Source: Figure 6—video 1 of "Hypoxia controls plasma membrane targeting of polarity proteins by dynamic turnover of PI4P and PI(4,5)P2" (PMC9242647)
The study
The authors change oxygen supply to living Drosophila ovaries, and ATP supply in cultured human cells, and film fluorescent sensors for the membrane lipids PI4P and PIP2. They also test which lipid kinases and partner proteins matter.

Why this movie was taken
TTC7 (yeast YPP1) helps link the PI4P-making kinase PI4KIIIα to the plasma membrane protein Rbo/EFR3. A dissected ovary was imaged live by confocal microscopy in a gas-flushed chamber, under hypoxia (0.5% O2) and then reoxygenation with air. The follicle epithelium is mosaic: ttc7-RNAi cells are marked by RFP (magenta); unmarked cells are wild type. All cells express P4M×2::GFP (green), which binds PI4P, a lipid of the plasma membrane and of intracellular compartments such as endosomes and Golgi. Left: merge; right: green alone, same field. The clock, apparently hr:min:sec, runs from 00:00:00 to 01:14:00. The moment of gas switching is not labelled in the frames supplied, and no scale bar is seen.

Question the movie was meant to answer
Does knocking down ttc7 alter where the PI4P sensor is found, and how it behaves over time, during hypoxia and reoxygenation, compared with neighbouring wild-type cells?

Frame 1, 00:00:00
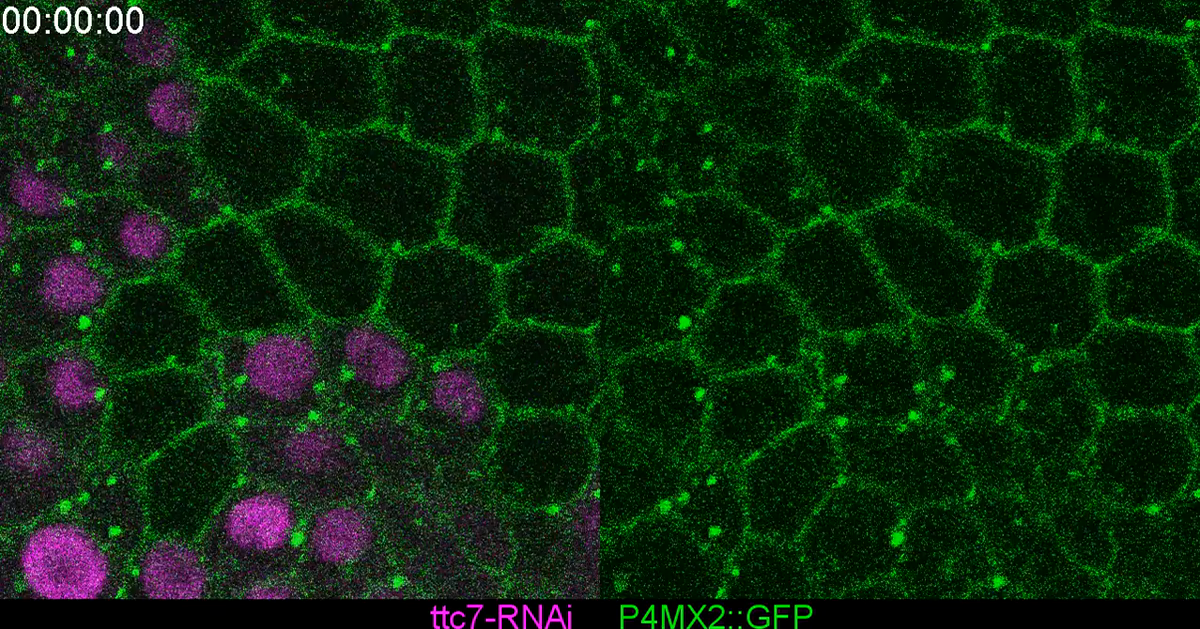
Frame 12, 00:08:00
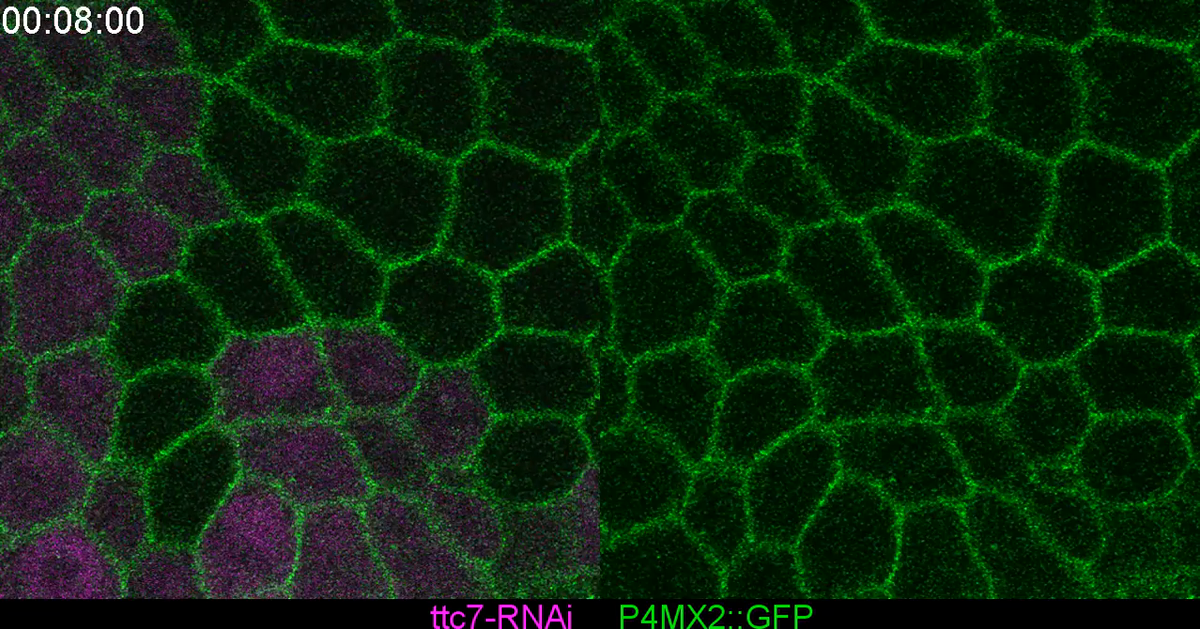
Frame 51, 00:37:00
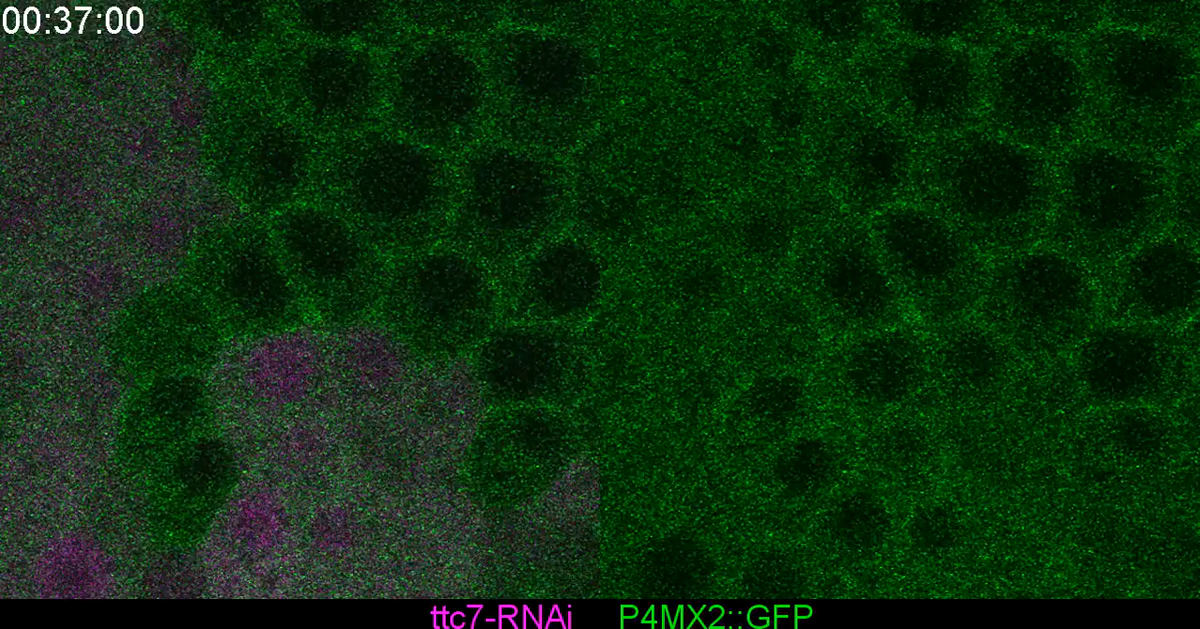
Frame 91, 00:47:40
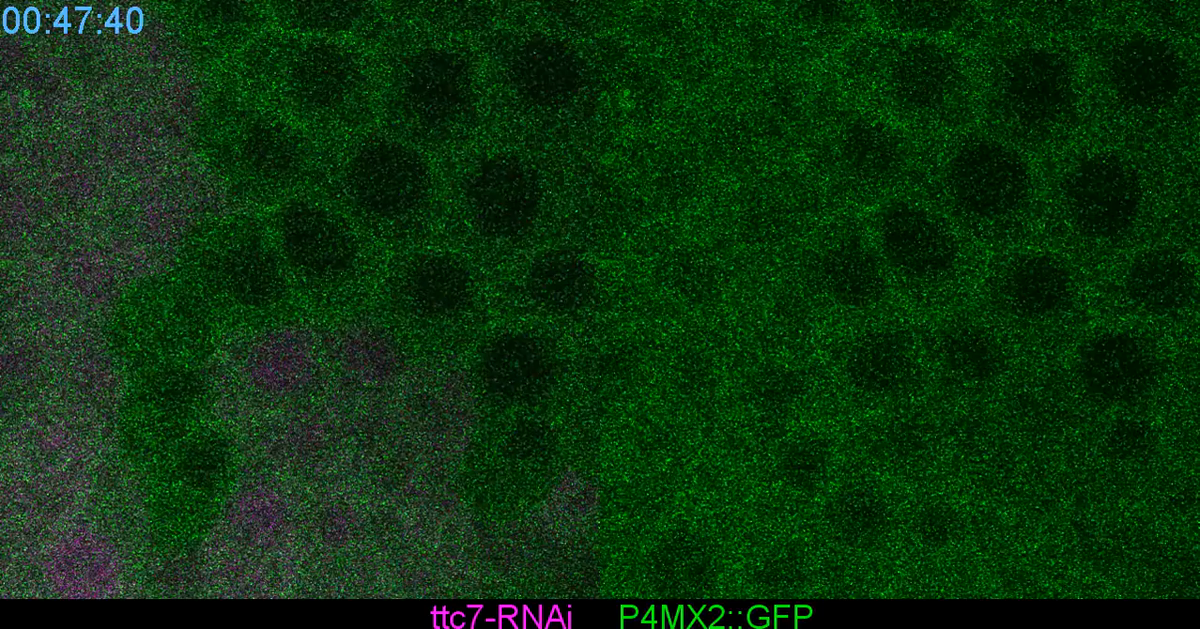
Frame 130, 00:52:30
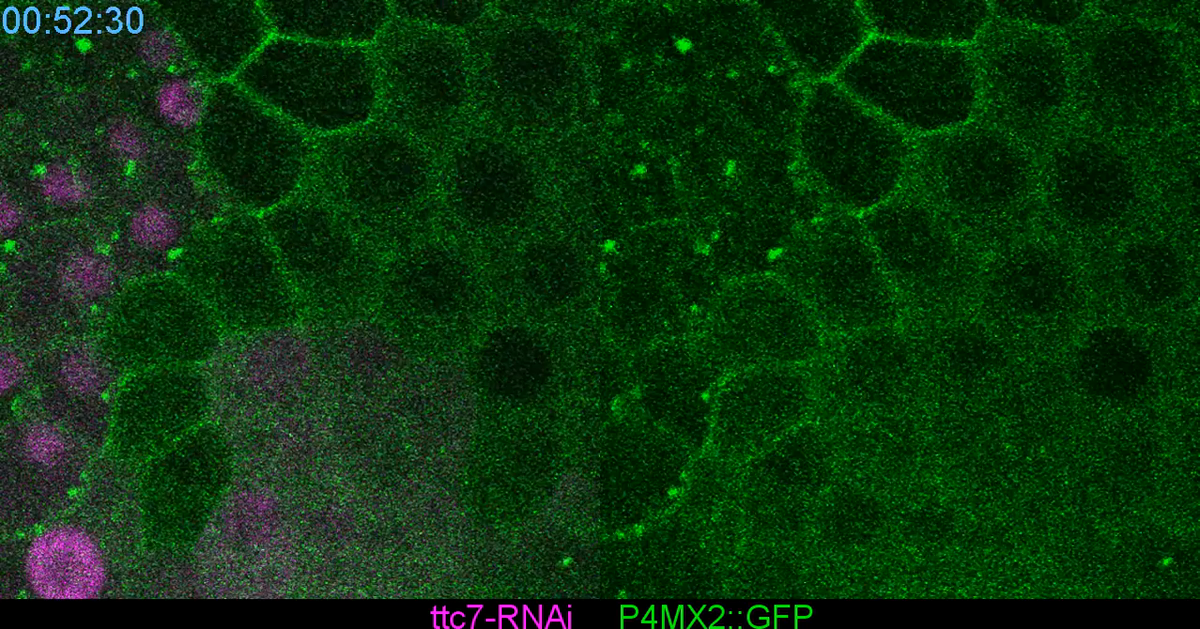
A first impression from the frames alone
Early hypoxia transiently gives ttc7-depleted cells an almost normal plasma membrane PI4P signal before it collapses. Seen: at 00:00 knockdown cells have bright puncta and weak mutual borders. By 6-8 min the puncta are nearly gone and the borders are almost continuous and close to wild-type appearance; they thin by 13 min. Wild-type borders strengthen only slightly. Background: simple loss of ATP and poor PI4KIIIα anchoring predict only a fall. Inference: the weak resting borders may partly reflect competition for sensor by internal PI4P. Alternatively, PIP2 dephosphorylation, transfer of internal PI4P, or a rescue of kinase targeting in early energy stress may supply the surface. If it is competition, the P4M sensor overstates the resting surface defect of ttc7 knockdown.

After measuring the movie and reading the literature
Surface PI4P signal rises before hypoxia removes it
As oxygen falls, a PI4P sensor leaves bright internal spots and cell outlines briefly brighten in ttc7-depleted cells (36 of 37 borders) and also in normal neighbours (22 of 23), before fading; the source paper already describes this and suggests released sensor as the cause.

The cause is untested. No movie here blocks internal PI4P synthesis in air, and the one within-cell test I could run was null: cells with more initial spots did not gain more border signal (22 knockdown and 15 wild-type cells). What follows separates what is seen from what is inferred.

Seen. At the start, ttc7-depleted follicle cells have bright internal P4M spots and faint shared borders; by 8 minutes the spots are gone and the borders continuous. Between 0-1 and 6-10 minutes, 36 of 37 knockdown borders brighten, and so do 22 of 23 wild-type borders. Knockdown borders then fade sooner. The ratio to wild type goes from 0.55 to 0.72 and falls to 0.43 by 17-19 minutes; both knockdown lobes agree. The claim of an almost normal surface is thus too strong, and the wild-type rise is nearly as large in absolute terms. One variant, integrated border area without drift correction, does not resolve the narrowing; with correction it does. Stable border width and roughly conserved regional signal argue against focus or sensor gain.

The sequence recurs in 3 of 3 other P4M knockdown movies opened (rbo, PI4KIIIα, triple PI4K). The narrowing recurs in 2 of 3; in rbo it does not, and crowded spots spoil that baseline. Each movie is one ovary.

Inferred. Competition is the simplest account: internal PI4P goes first and released sensor binds the PI4P remaining at the surface. Timing and the regional budget fit. Against it stand the null per-cell test, similar absolute gains in both genotypes, and only a weak rise in the wild-type dual-sensor movie although spots clearly vanish. PIP2 conversion could contribute: in that movie the PIP2 sensor declines as spots disappear, although in ttc7 mosaics it stays flat through much of the nuclear RFP leak. Transfer of internal PI4P cannot be separated from sensor release. Rescue of kinase targeting is unlikely, since the rise persists when the kinases are depleted.

The source paper already contains the essentials. It reports that spots disappear first, that surface P4M rises transiently in early hypoxia, and that freed sensor is the likely reason; it repeats the rise for triple-knockdown cells. Figure 6A' plots the early rise and faster fall for ttc7-RNAi, while the ttc7 text says only similar but milder. Figures 1, 2, 3 and 5 show comparable early rises.

What is left is a small corollary: because each curve is normalised to its own start, the paper does not show the gap between genotypes shrinking, so resting P4M images may exaggerate the surface defect. The main finding is in the source paper.

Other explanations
(1) Real PI4P gain from PIP2 dephosphorylation, about 20%, possibly contributory. For: in wild-type cells with both sensors, PLC-PH border falls 81 to 66 (frames 7-23) while P4M holds or rises slightly. Against: in the ttc7 PIP2 movie kk borders stay about 60-65 while the nuclear RFP leak runs from 4.6 to 2.4; aligning two ovaries by that leak is inference, and by leak 1.5 the PIP2 border has dropped to 54. (2) Transfer of internal PI4P to the surface, about 12%, not separable from sensor release; raised in the paper's Discussion. (3) Rescue of kinase targeting, about 3%: the rise also occurs with PI4KIIIα or three PI4Ks knocked down, residual kinase not excluded. (4) Focus or settling, about 5%: stable width, little drift, survives registration, repeated in other ovaries; no z-stack or air-only control.

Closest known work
PMC9242647 (the source; the only paper opened): same event and same competition explanation, in wild type and PI4K-3KD text and plotted for ttc7 in Figure 6A'. Left as new: only the un-normalised narrowing of the genotype gap and its corollary for reading resting images. The paper cites Sohn 2018 and Wills 2018 for more sensor binding internal PI4P when surface PI4P is low; my searches returned neither. Search entries seen but not opened: PMC10491111 (surface PI4P turnover, ORP2/SAC1), PMC8671492 (PI4P pools and KCNQ1), PMC11812570 (a different sensor caveat).

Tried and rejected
First quantification script returned nothing, replaced by a check. Per-cell puncta-versus-gain test null. Class-average profile ratio noisier (0.47, 0.39, 0.45, 0.50, 0.54, 0.73, then 0.47). Integrated-area narrowing without registration not significant. Rbo baseline ratios above 1 are an artefact of dense puncta; from 8 min its ratio only falls. 3KD and PI4KIIIα borders were partly oversegmented and selected by brightness near their peak, which biases their rise upward: supportive only. Bootstrap treats borders as independent though they share cells, so its intervals are too narrow. Dual-sensor segmentation suffers drift (both channels drop at frames 5-7).

